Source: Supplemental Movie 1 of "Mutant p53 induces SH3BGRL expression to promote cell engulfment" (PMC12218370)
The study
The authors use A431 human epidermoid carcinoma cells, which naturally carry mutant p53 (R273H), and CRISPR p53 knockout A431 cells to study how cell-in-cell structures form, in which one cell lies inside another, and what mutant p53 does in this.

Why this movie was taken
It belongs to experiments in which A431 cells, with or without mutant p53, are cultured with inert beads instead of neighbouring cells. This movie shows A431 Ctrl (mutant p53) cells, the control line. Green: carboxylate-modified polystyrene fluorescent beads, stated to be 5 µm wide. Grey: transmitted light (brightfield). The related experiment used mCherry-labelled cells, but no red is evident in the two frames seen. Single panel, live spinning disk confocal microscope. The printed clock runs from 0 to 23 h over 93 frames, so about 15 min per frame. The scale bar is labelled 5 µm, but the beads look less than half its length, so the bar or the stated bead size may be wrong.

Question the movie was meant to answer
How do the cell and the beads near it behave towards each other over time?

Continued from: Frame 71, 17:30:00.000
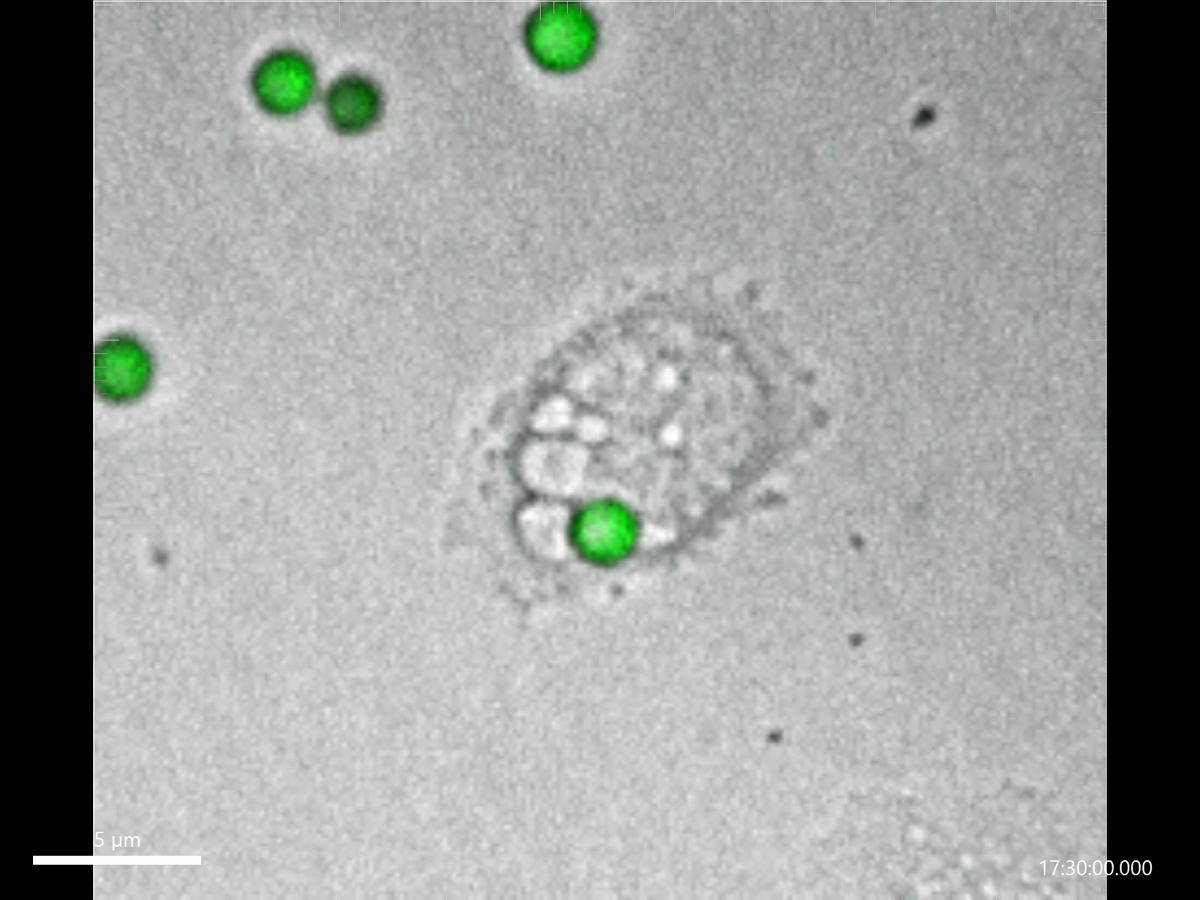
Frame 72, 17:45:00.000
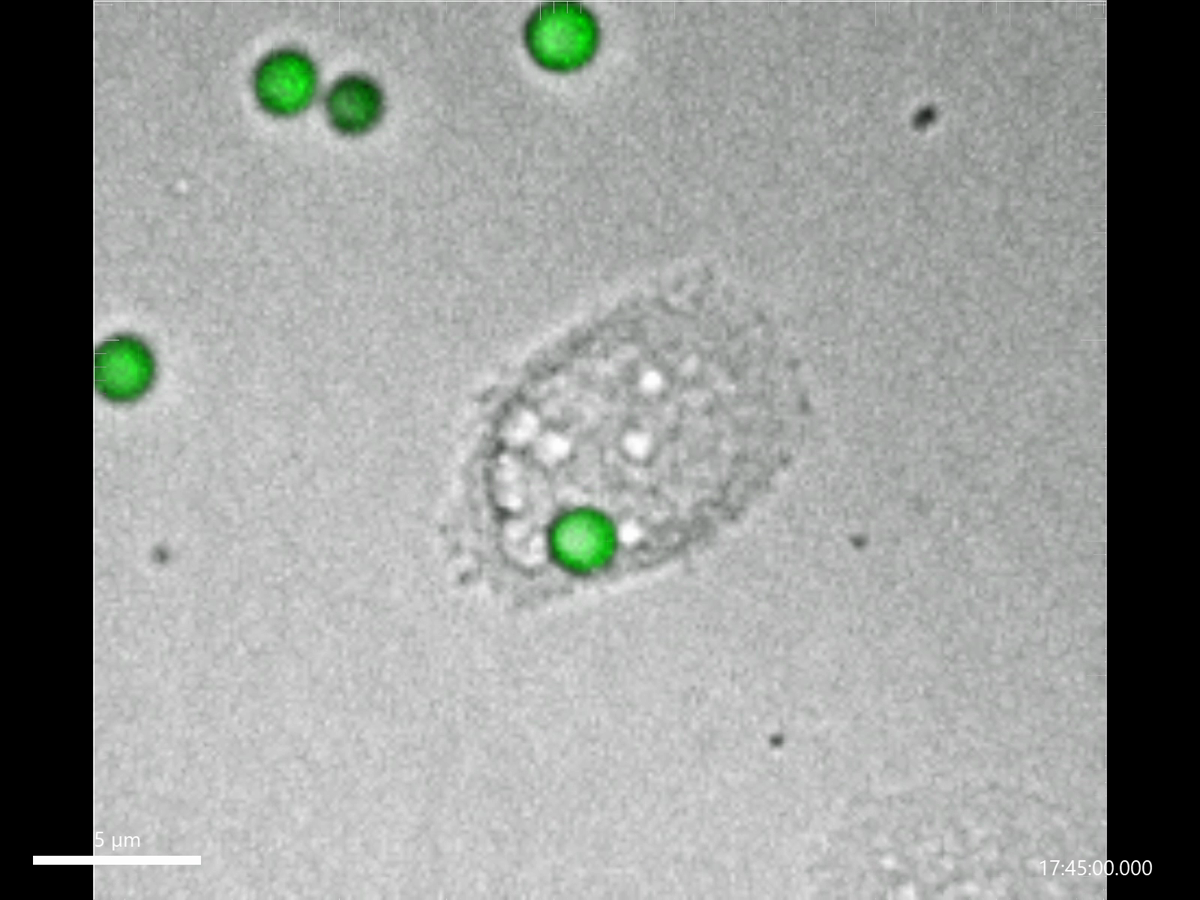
The cell relaxes and respreads again. The tight rim of 17:30 gives way to a flatter, elongated body, and the ragged skirt becomes a more continuous margin that extends farthest at the two ends. Falling cortical actomyosin tension with renewed actin-driven protrusion probably explains this. A second recovery within 15 minutes strengthens the case for repeated contraction and spreading over progressive injury.

The bead moves outward by about a third of its diameter and most of the prominent vacuoles by about half, largely undoing their last inward shift, while distant beads barely move. The vacuole side again deforms more than the region holding the bead. A narrow strip of cell once more extends beyond the bead, but since this margin comes and goes, it does not prove enclosure.

The two largest vacuoles now look smaller, narrower and unevenly bright, so their apparent enlargement in my last note was probably a reversible change in shape or focus, not sustained swelling. No fusion with a bead compartment is visible.

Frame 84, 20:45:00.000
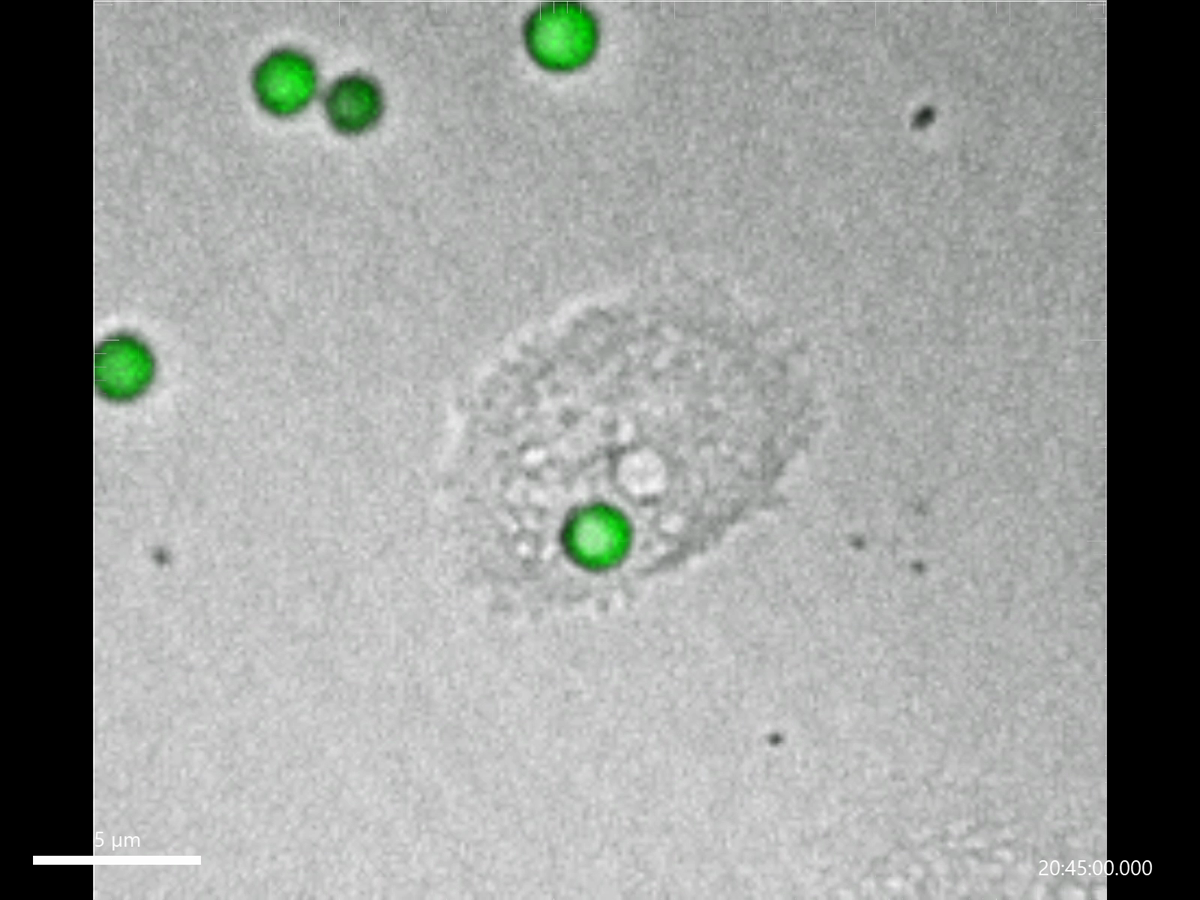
The cell remodels its vacuoles while its grip on the bead stays steady. Between 17:45 and 19:15, one vacuole under the margin swells until it is longer than the bead is wide, while the separate vacuole touching the bead shrinks to a small vesicle or disappears. Fusion could explain this, though no merger is caught. The large vacuole lasts until 19:45, then shrinks in steps, to about two-thirds of a bead width at 20:00 and about half at 20:15, and by 20:45 only small vesicles occupy its place. Stepwise shrinkage fits loss of fluid and budding of small vesicles better than a single sudden emptying to the outside; macropinosomes in macrophages shrink osmotically and break into tubules and vesicles in this way (PMC9630563), but no marker identifies these vacuoles. Another vacuole deeper in the cell grows to about three-quarters of a bead width and stays sharp, so focus alone is unlikely and the swelling is real.

The bead wobbles, with a net shift of only about a quarter of its diameter, so the swollen vacuole is not what holds it. The cell spreads flatter, probably by actin-driven protrusion, with a ruffled margin about half a bead width beyond the bead. Retention is durable, but membrane enclosure is still unproven.

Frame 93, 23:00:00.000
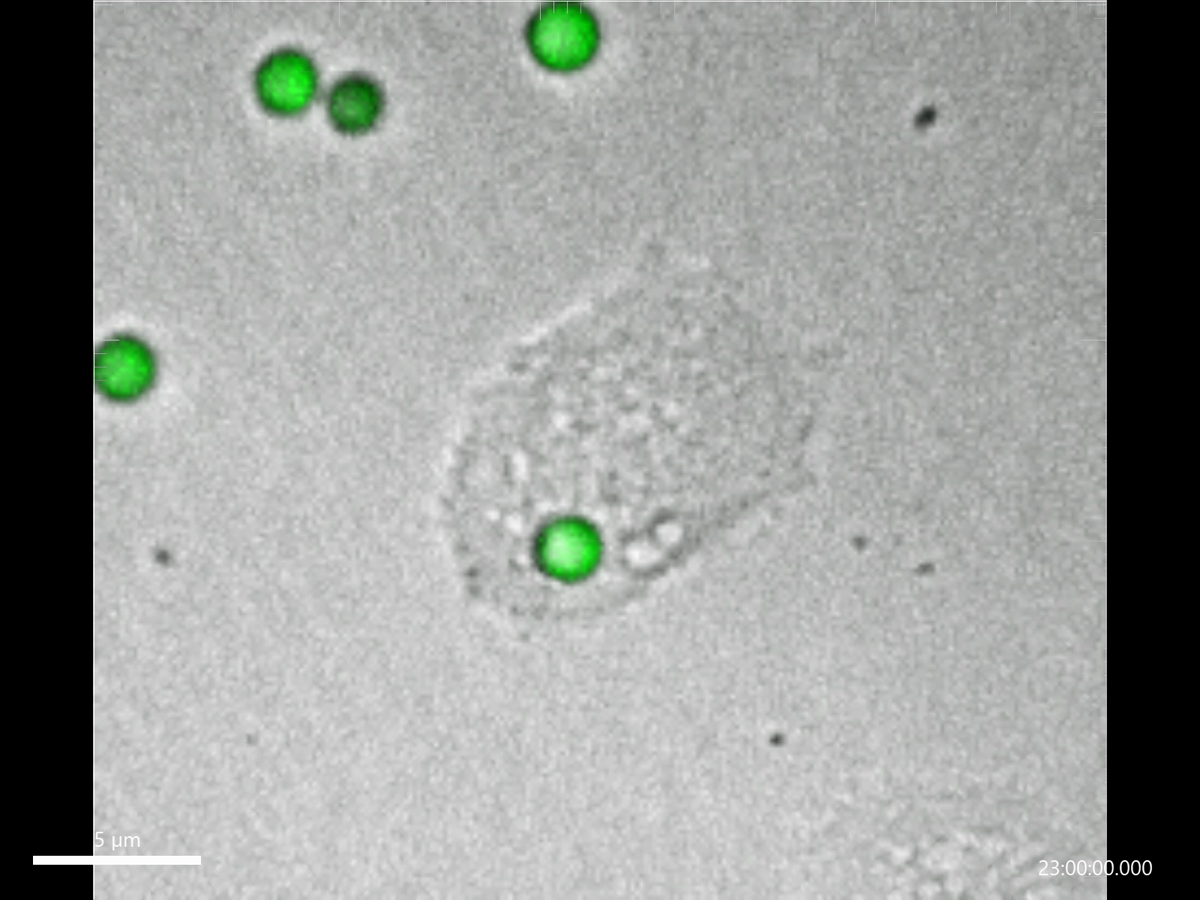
The cell ends the movie still holding the bead, about 15 hours after the inward step, while its vacuoles turn over again. The large vacuole beside the bead lasts until 21:30, becoming oval and moving toward the margin. At 21:45 an elongated vacuole and a small round one lie in its place, and by 22:00 only small, irregular vesicles remain there. That intermediate favours fragmentation or collapse into smaller vesicles, although the split itself falls between frames and some fluid could also have been released outside. Two rounded vacuoles lie under the margin at the end. The bead outlasts both large vacuoles, so its retention does not depend on them.

The bead wobbles by up to about half its diameter, then slides about 0.4 of its diameter along the periphery in the last 15 minutes, while distant beads barely move. The cell stays flat, with straight edges between pointed corners, probably actomyosin tension between adhesion sites, and margin still extends beyond the bead.

Overall, the cell captures, moves and retains an inert bead that touches it, but does not migrate to the others. Full membrane enclosure and a role for mutant p53 remain unproven without a membrane marker or the knockout comparison.

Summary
A single A431 cell captures the one inert bead that touches it. Because a bead has no cadherins or motors of its own, the cell must supply the force, probably through adhesion and actomyosin. From 0:00 to 7:30 the cell grips the bead and shifts it stop-and-go along its margin, with most of the bead still outside. A ruffled lobe flanks the bead by 6:30 but then stalls. Between 7:30 and 7:45 the bead moves about 0.8 of its diameter inward as the edge advances past it, and it remains held to the end, about 15 hours later. The bead stays peripheral rather than travelling to the cell centre. Two small vesicles already lie near it by 6:30, and the vacuole cluster there grows large by 11:45 and larger still by 14:45. From 16:15 to 17:45 the cell repeatedly contracts and respreads, dragging bead and vacuoles by different amounts. By 23:00 it is flat, the earlier large vacuoles have gone and two rounded ones lie under the margin.

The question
The movie answers the question partly. The cell binds the bead touching it (0:00), moves it along the margin (to 7:30), draws it within its outline (7:45) and retains it through contraction (16:15, 17:30) to 23:00. The other beads barely move, and the cell neither migrates to them nor visibly reaches for them. This is active, contact-dependent capture of an inert target, and apparent uptake. After 7:45 the bead's centre stays mostly dimmer than before, more than the distant beads change, which fits a bead lower down or bathed in cytoplasm and makes a ride on top of the cell less likely. Full internalisation is still unproven: at 16:15 and 17:15 the bead lies at the rim, its bright centre partly returns at 16:45 and 17:15, and brightfield cannot separate a bead inside from one held on or under the cell. One cell with one bead and no knockout cannot show a role for mutant p53; in earlier A431 co-cultures mutant p53 cells were more often the host, but p53-null cells could engulf too (PMC6076230).

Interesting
1. Capture stalls for over seven hours, then advances within 15 minutes. The cell may need slow receptor engagement or enough spreading before it can wrap the bead; other epithelial cells took about 23–32 minutes to internalise smaller, ligand-coated beads (PMC2699028), so the final step here is not unusually slow, but the wait is long. I am confident of the timing, but not the cause. Faster three-dimensional imaging of actin and membrane, with an outside-only bead label and actin or myosin inhibitors, would test this.

2. Large vacuoles swell near the bead and then disappear, twice (shrinking stepwise from 19:45 to 20:45, and breaking up between 21:30 and 22:00), while the bead remains. This could be macropinosome or endolysosome turnover, or stress. I am confident of the turnover, but a link to the bead is uncertain: the first two vesicles of the cluster were present over an hour before the inward step, and the neighbouring cell also has vesicles. Dextran, LAMP1 and PI3P markers, PIKfyve activity tests and bead-free controls would help.

3. The cell contracts and respreads within 15-minute intervals, without visible division. Pulsed RhoA–myosin activity is plausible. I am fairly sure of the shape changes, but not the trigger. RhoA and myosin reporters, ROCK inhibition, and cells with and without beads or mutant p53 would test it.

